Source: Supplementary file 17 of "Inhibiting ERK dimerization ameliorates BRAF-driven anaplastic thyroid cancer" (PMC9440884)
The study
The authors treat four human anaplastic thyroid carcinoma cell lines, two BRAF-mutant (8505c, OCUT2) and two RAS-mutant (CAL62, HTH83), with DEL-22379, described as an ERK dimerization inhibitor, or with the MEK inhibitor U0126, and test signalling and tumour-related behaviour.

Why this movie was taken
It is one of a set with a representative scratch-wound video per condition (vehicle DMSO, DEL-22379 at 1 or 2.5 µM, or U0126 at 10 µM). The file has no label; from file order it is probably OCUT2 with 10 µM U0126, but cell line and treatment are unsure. A confluent monolayer was given mitomycin C for 2 h to halt proliferation, scratched to leave a cell-free gap, washed, and filmed in 10% serum medium. Single panel, unlabelled transmitted light, no fluorescent marker. The paper gives 20–24 h of recording; 49 frames, interval not stated. No printed clock or scale bar.

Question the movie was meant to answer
How do the cells bordering the scratch behave over time under this condition, and does the cell-free area change?

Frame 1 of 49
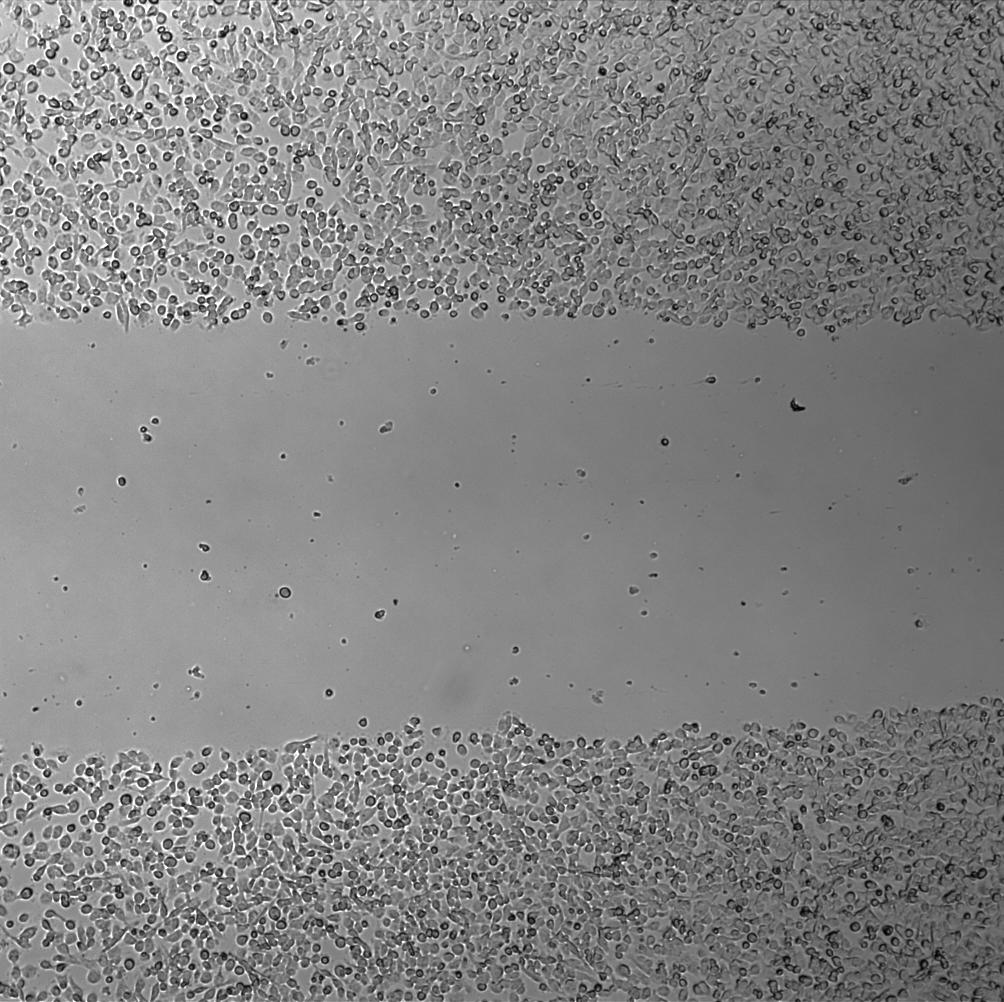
Two facing sheets of human anaplastic thyroid carcinoma cells border a strip of bare substrate, with the removed neighbours leaving free edges on both sides. In such dedifferentiated, mesenchymal-like cells, a free edge normally triggers Rac- and Arp2/3-driven lamellipodia, new integrin adhesions and actomyosin pulling at the rear, so cells crawl into the space singly or as loose streams. ERK signalling, constitutively driven by mutant BRAF or RAS in these lines, supports this through adhesion turnover, contractility and motility genes. If the drug is U0126, as file order suggests, MEK can no longer activate ERK, and the movie asks how much migration remains. Mitomycin C should have blocked proliferation, so closure would mainly reflect movement and spreading.

The wound is fresh. Both fronts are still fairly straight, and most border cells are compact and rounded, with few spindle-shaped ones and no broad protrusions resolvable at this magnification. Cells behind the edge are dense, but small gaps separate many of them, which fits weak cell–cell cohesion; the many round, refractile cells are probably loosely attached, stressed by handling or dying. The gap holds only scattered round bodies and fragments, probably detached cells and scratch debris, so invasion has not visibly begun.

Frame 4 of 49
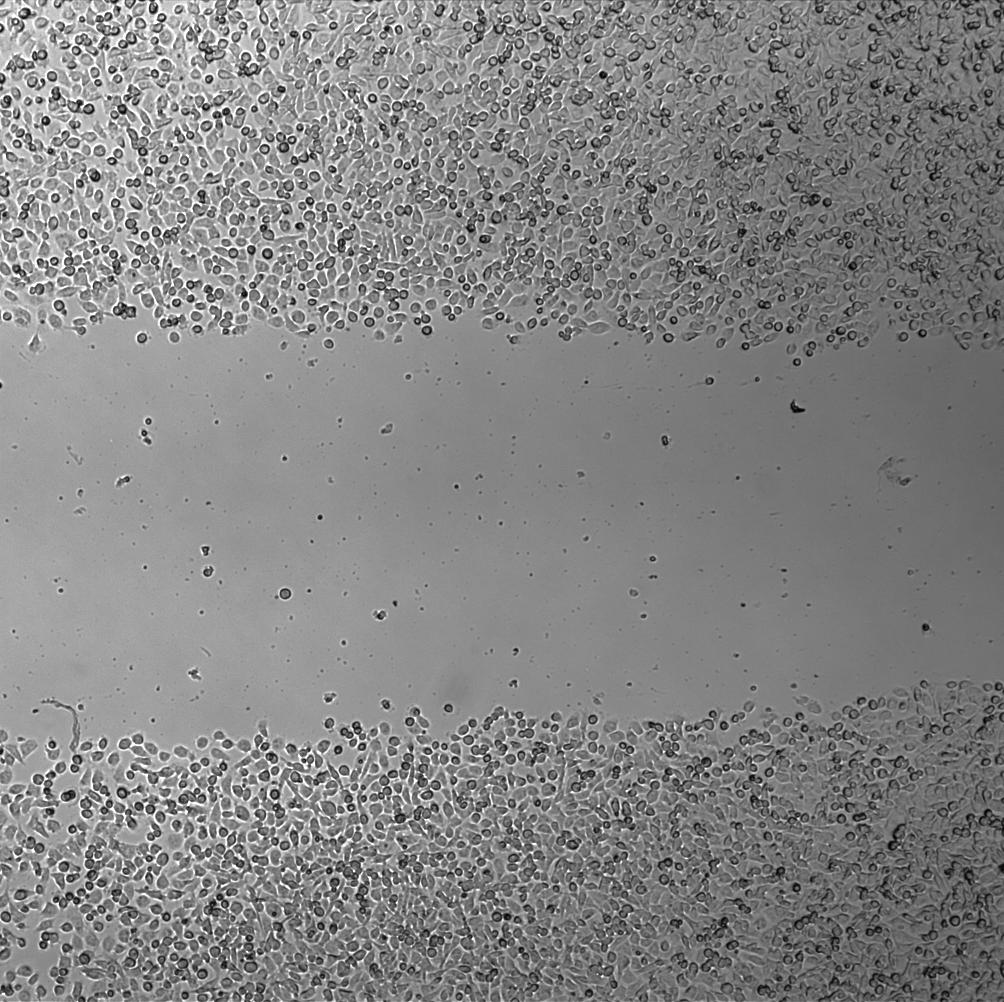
Both sheets have begun to edge into the wound, by about a cell diameter or less on each side, while most of the debris on the bare substrate stays in place, so this is real advance rather than stage drift. If the recording spans 20–24 h, this took about 1.5 h. The fronts move raggedly: individual round or oval cells now sit just ahead of their neighbours, and one border cell has become fan-shaped with its broad end facing the gap, probably a lamellipodium.

Behind the edge, many cells have flattened into polygonal or elongated shapes and filled some bare patches. Those gaps therefore probably owed something to contraction during handling, not just weak cohesion. Re-spreading through integrin adhesion and serum-stimulated PI3K–Rac signalling could produce this, and the crowded sheet may also push its border outward. If MEK is blocked, these early steps evidently don't need full ERK activity. Many cells remain rounded, and sustained migration isn't yet established.

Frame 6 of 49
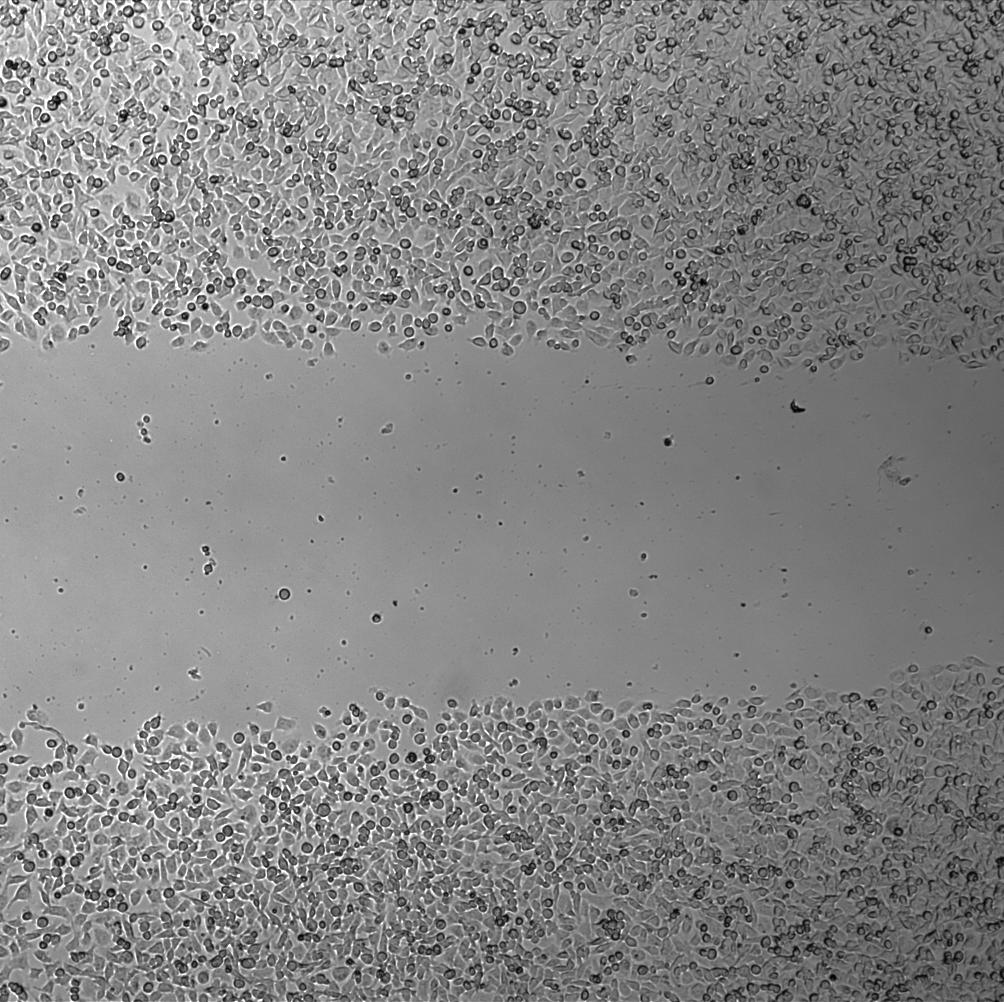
Both sheets keep migrating, adding roughly another cell diameter per side in about an hour (if the recording spans 20–24 h), so the early advance is more than a brief relaxation after the scratch. Border cells have become more teardrop- or fan-shaped, and along the lower front a few now stand almost free of the sheet. This suggests Rac-driven protrusion by individual cells, with little cadherin-like coupling holding them back. Polarity looks unstable: the fan-shaped cell on the upper front first broadened, then could no longer be picked out as a leader.

Behind the upper front, small bare patches have opened, while some in the lower sheet have shrunk, so cells are rearranging and forward movement isn't fully matched by followers. If MEK is inhibited, that hasn't stopped motility; U0126 might still slow it, which needs the DMSO movie to judge. A few irregular bodies in the wound have become round, so they are probably stranded cells or dying remnants rather than inert debris.

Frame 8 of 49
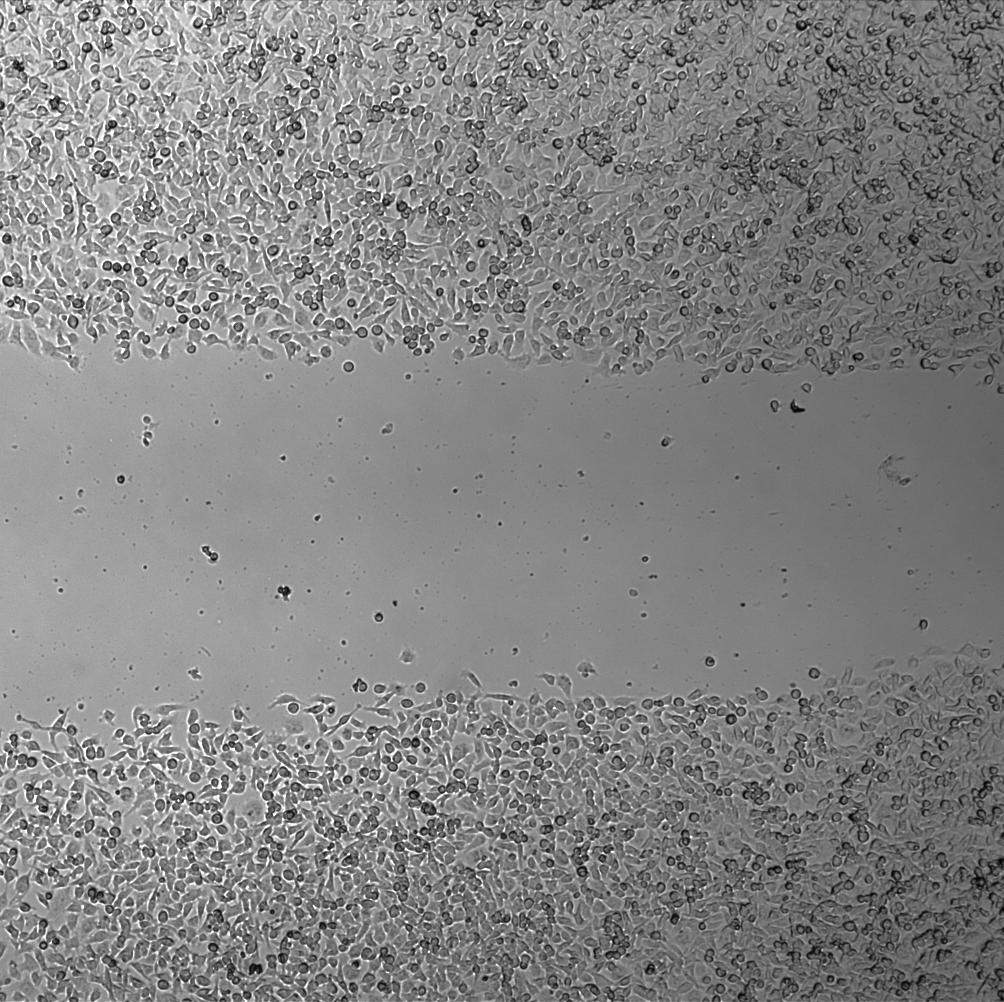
The border cells are shifting from compact shapes to polarised, crawling ones, while the fronts as a whole gain only about a cell diameter or less. At one end of the upper front, a cluster of cells has elongated and points into the wound with broad tips, as expected when Rac-driven protrusion at the front is coupled to actomyosin contraction at the rear. On the lower front, some spindle cells lie along the edge rather than across it, so polarity isn't yet aligned with the gap and much of this motility probably doesn't produce closure.

Leadership remains transient: a teardrop-shaped cell ahead of the upper sheet appears to have rounded up, probably by losing adhesion, though contraction or entry into mitosis from G2 is possible; no division is visible.

In the wound, one smooth, round stranded cell has become dark and lobed, suggesting apoptotic blebbing and supporting the earlier idea that some bodies are dying cells. Whether the drug, mitomycin C or detachment caused this is unclear.

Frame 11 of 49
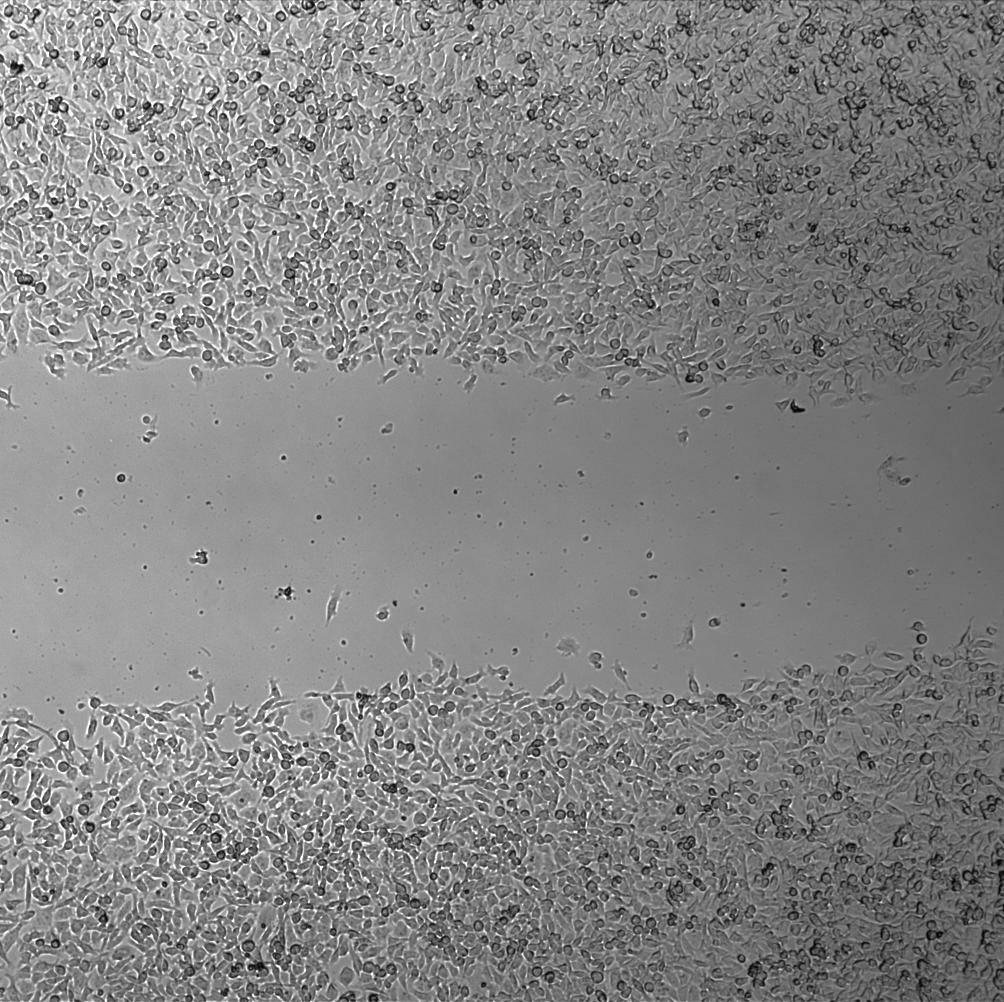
The invasion has moved from loosening edges to single-cell migration. Along the lower front, several spindle cells now point across the gap, and a few have bare substrate on all sides. One advanced by about its own length between the last two frames, about half an hour if the recording spans 20–24 h. Cells moving this independently suggest weak cadherin coupling, with Rac-driven protrusion and rear contraction organised within each cell.

The sheets themselves gain only about a cell diameter or less. On the upper front, many border cells have flattened but lie along the margin, and only a few have stepped ahead, so the orientation that favours closure is clearer on the lower side.

Some bodies stranded in the gap have shifted and changed shape while nearby debris stayed put, so probably not all are dying. If MEK is blocked, polarised crawling evidently survives; PI3K–Rac or Src–FAK signalling could sustain it, though incomplete inhibition is possible too.

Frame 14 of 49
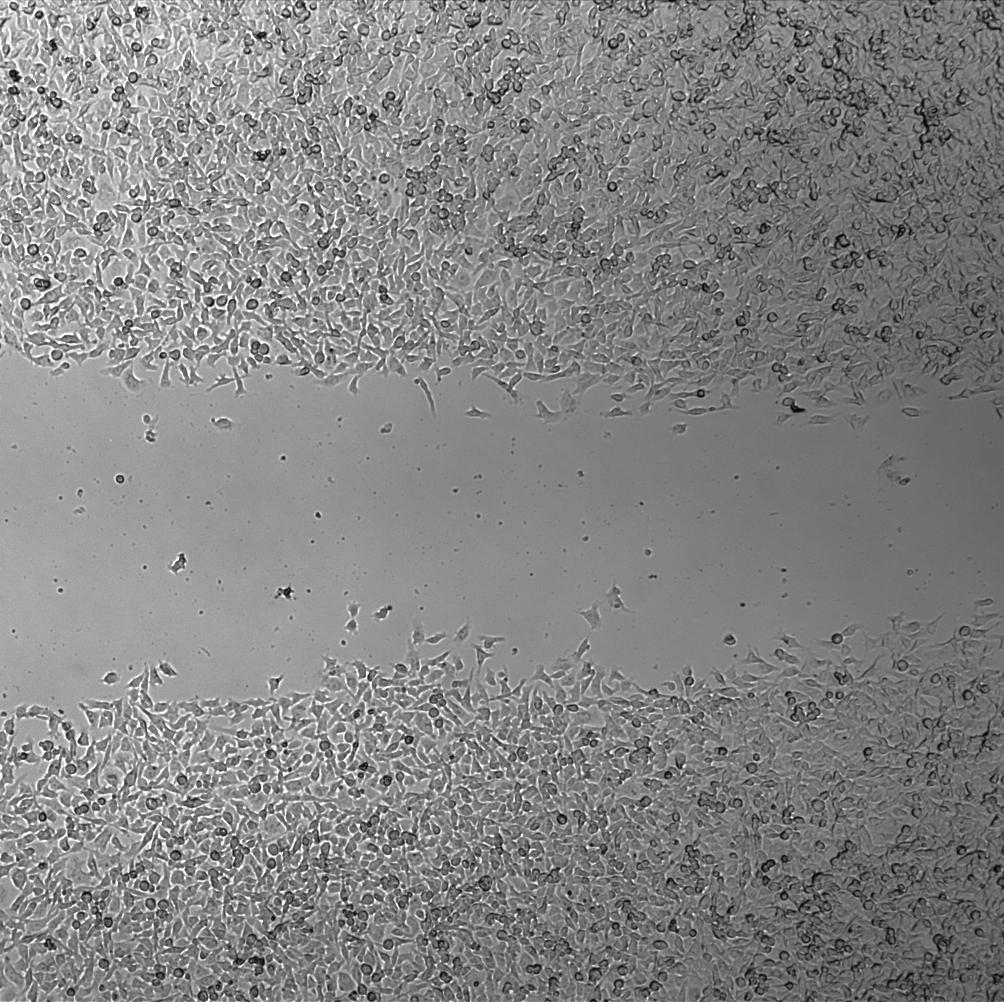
The upper sheet is now catching up with the lower one in sending out single migrating cells. Its border cells had mostly lain along the margin, but several now extend narrow or fan-shaped fronts into the gap. One left the edge rounded, then took on a polarised shape and crawled about two cell lengths out in roughly 1.5 h (if the recording spans 20–24 h). This cell probably broke its neighbour contacts first, then built a Rac-driven front with new adhesions.

Free cells near the lower front move quickly but not always forward: one travelled several cell lengths mostly sideways and now sits beside another scout. Such weakly directed crawling helps explain why the sheets gain only about a cell diameter, although the lower front now bulges where several cells advance together.

One isolated spindle cell rounded up, stayed compact, then pinched into an hourglass of two similar bodies with no other cell arriving. It probably divided, so mitomycin C may not have held every cell; one already in G2 when treated could behave this way.

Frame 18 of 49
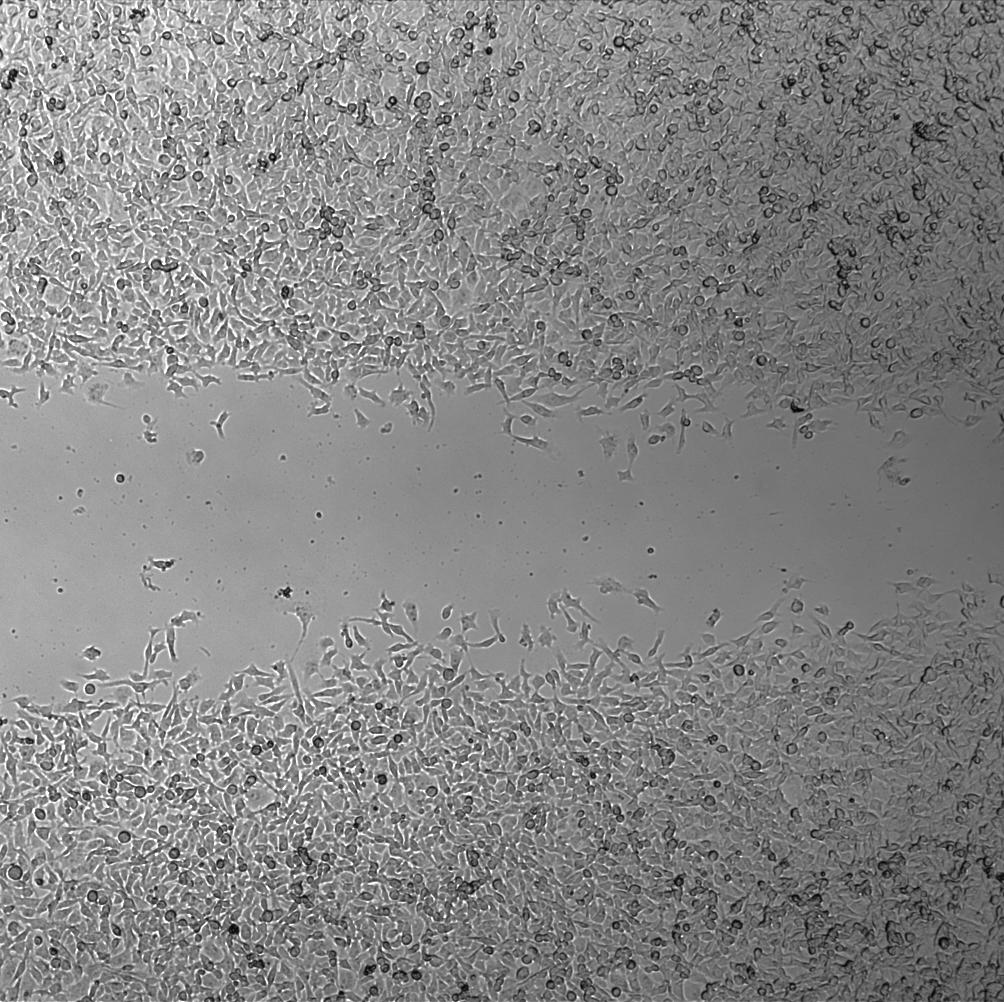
Both fronts are loosening into a wider zone of single cells, while the dense sheets behind gain one to two cell diameters in roughly 2 h (if the recording spans 20–24 h); about half the original bare area is now left. One upper-border cell shows the escape step: it stretched into the gap on a thinning tail, then came free and became branched. Rear release of this kind probably needs myosin contraction and adhesion disassembly. ERK supports both in other cells, so any MEK block here hasn't abolished them. Elsewhere along this edge, cells still stretch parallel to the margin.

On the lower side, scouts are more numerous, some with long trailing tails suggesting slower rear release, and followers have filled a bare notch in the sheet.

The scout that left the upper margin earlier kept crawling, flattened, then became compact about two cell lengths farther on. A previously compact stranded clump has extended elongated parts, so some stranded material is viable. The hourglass pair separated at once into two spread cells, which supports division, and an upper-front cell rounded up and became another tight, equal pair. Mitomycin C therefore probably hasn't stopped every cell.

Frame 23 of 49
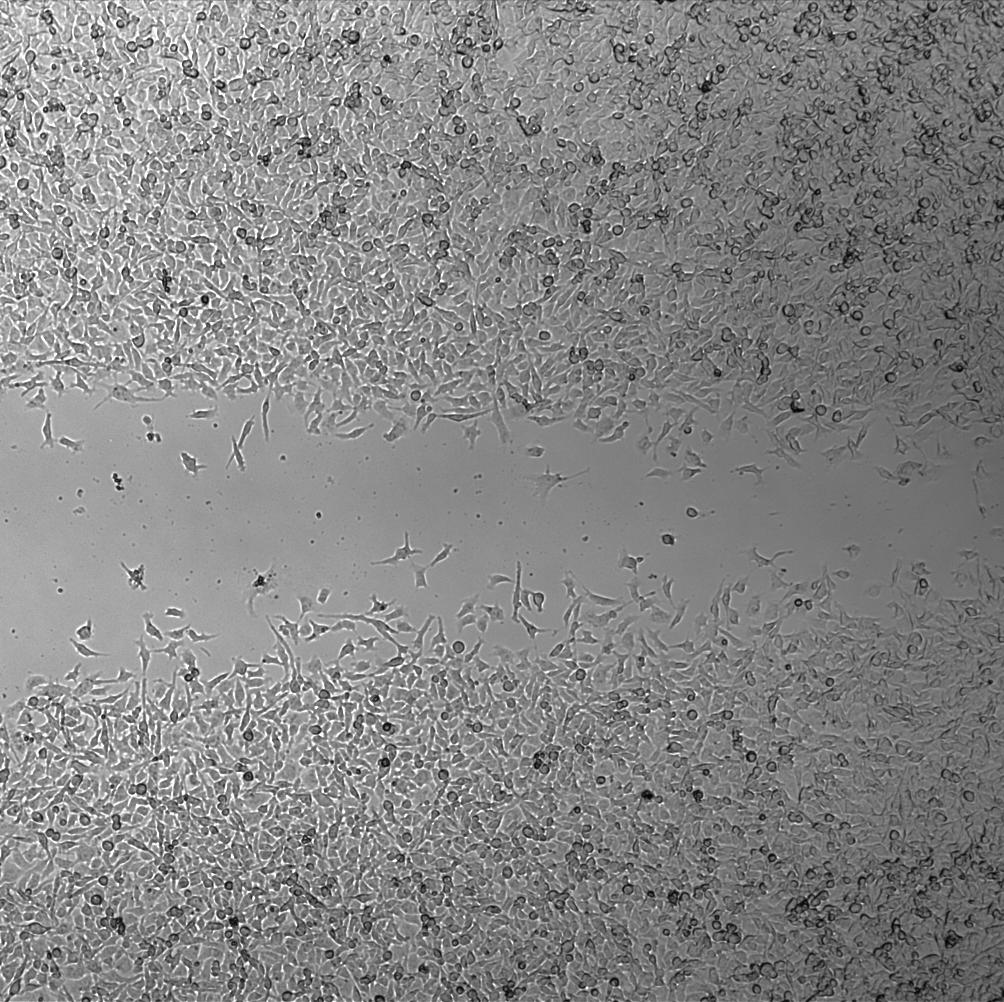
Scouts lead the closure and the sheets nearly keep pace with them. In about 2.5 h (if the recording spans 20–24 h), each sheet gains about two cell diameters and the bare area falls from about a half to just over a third of its starting value. Near mid-wound, a branched cell from the upper side and a loose trio ahead of the lower front stand only a few cell lengths apart. Scouts near the upper sheet alternate between long spindles and compact shapes with little net advance, probably cycles of Rac-driven extension and myosin contraction that don't hold one direction. Behind them, new spindle cells leave the margin and one touches a scout.

The tight pair at the upper front re-spread as two cells, and a lower-front scout rounded up and became a similar pair, so some divisions continue.

In the gap, a smooth round body that had stayed in place breaks abruptly into dark lobes within one frame, again suggesting apoptosis. A lower-front scout reached the lobed remains of the stranded cell that broke up earlier, and this clump then shifted with the spread cell beneath or around it. Dragging through adhesion, or engulfment, could explain this. If MEK is inhibited, exploration persists, though much of it is inefficient.

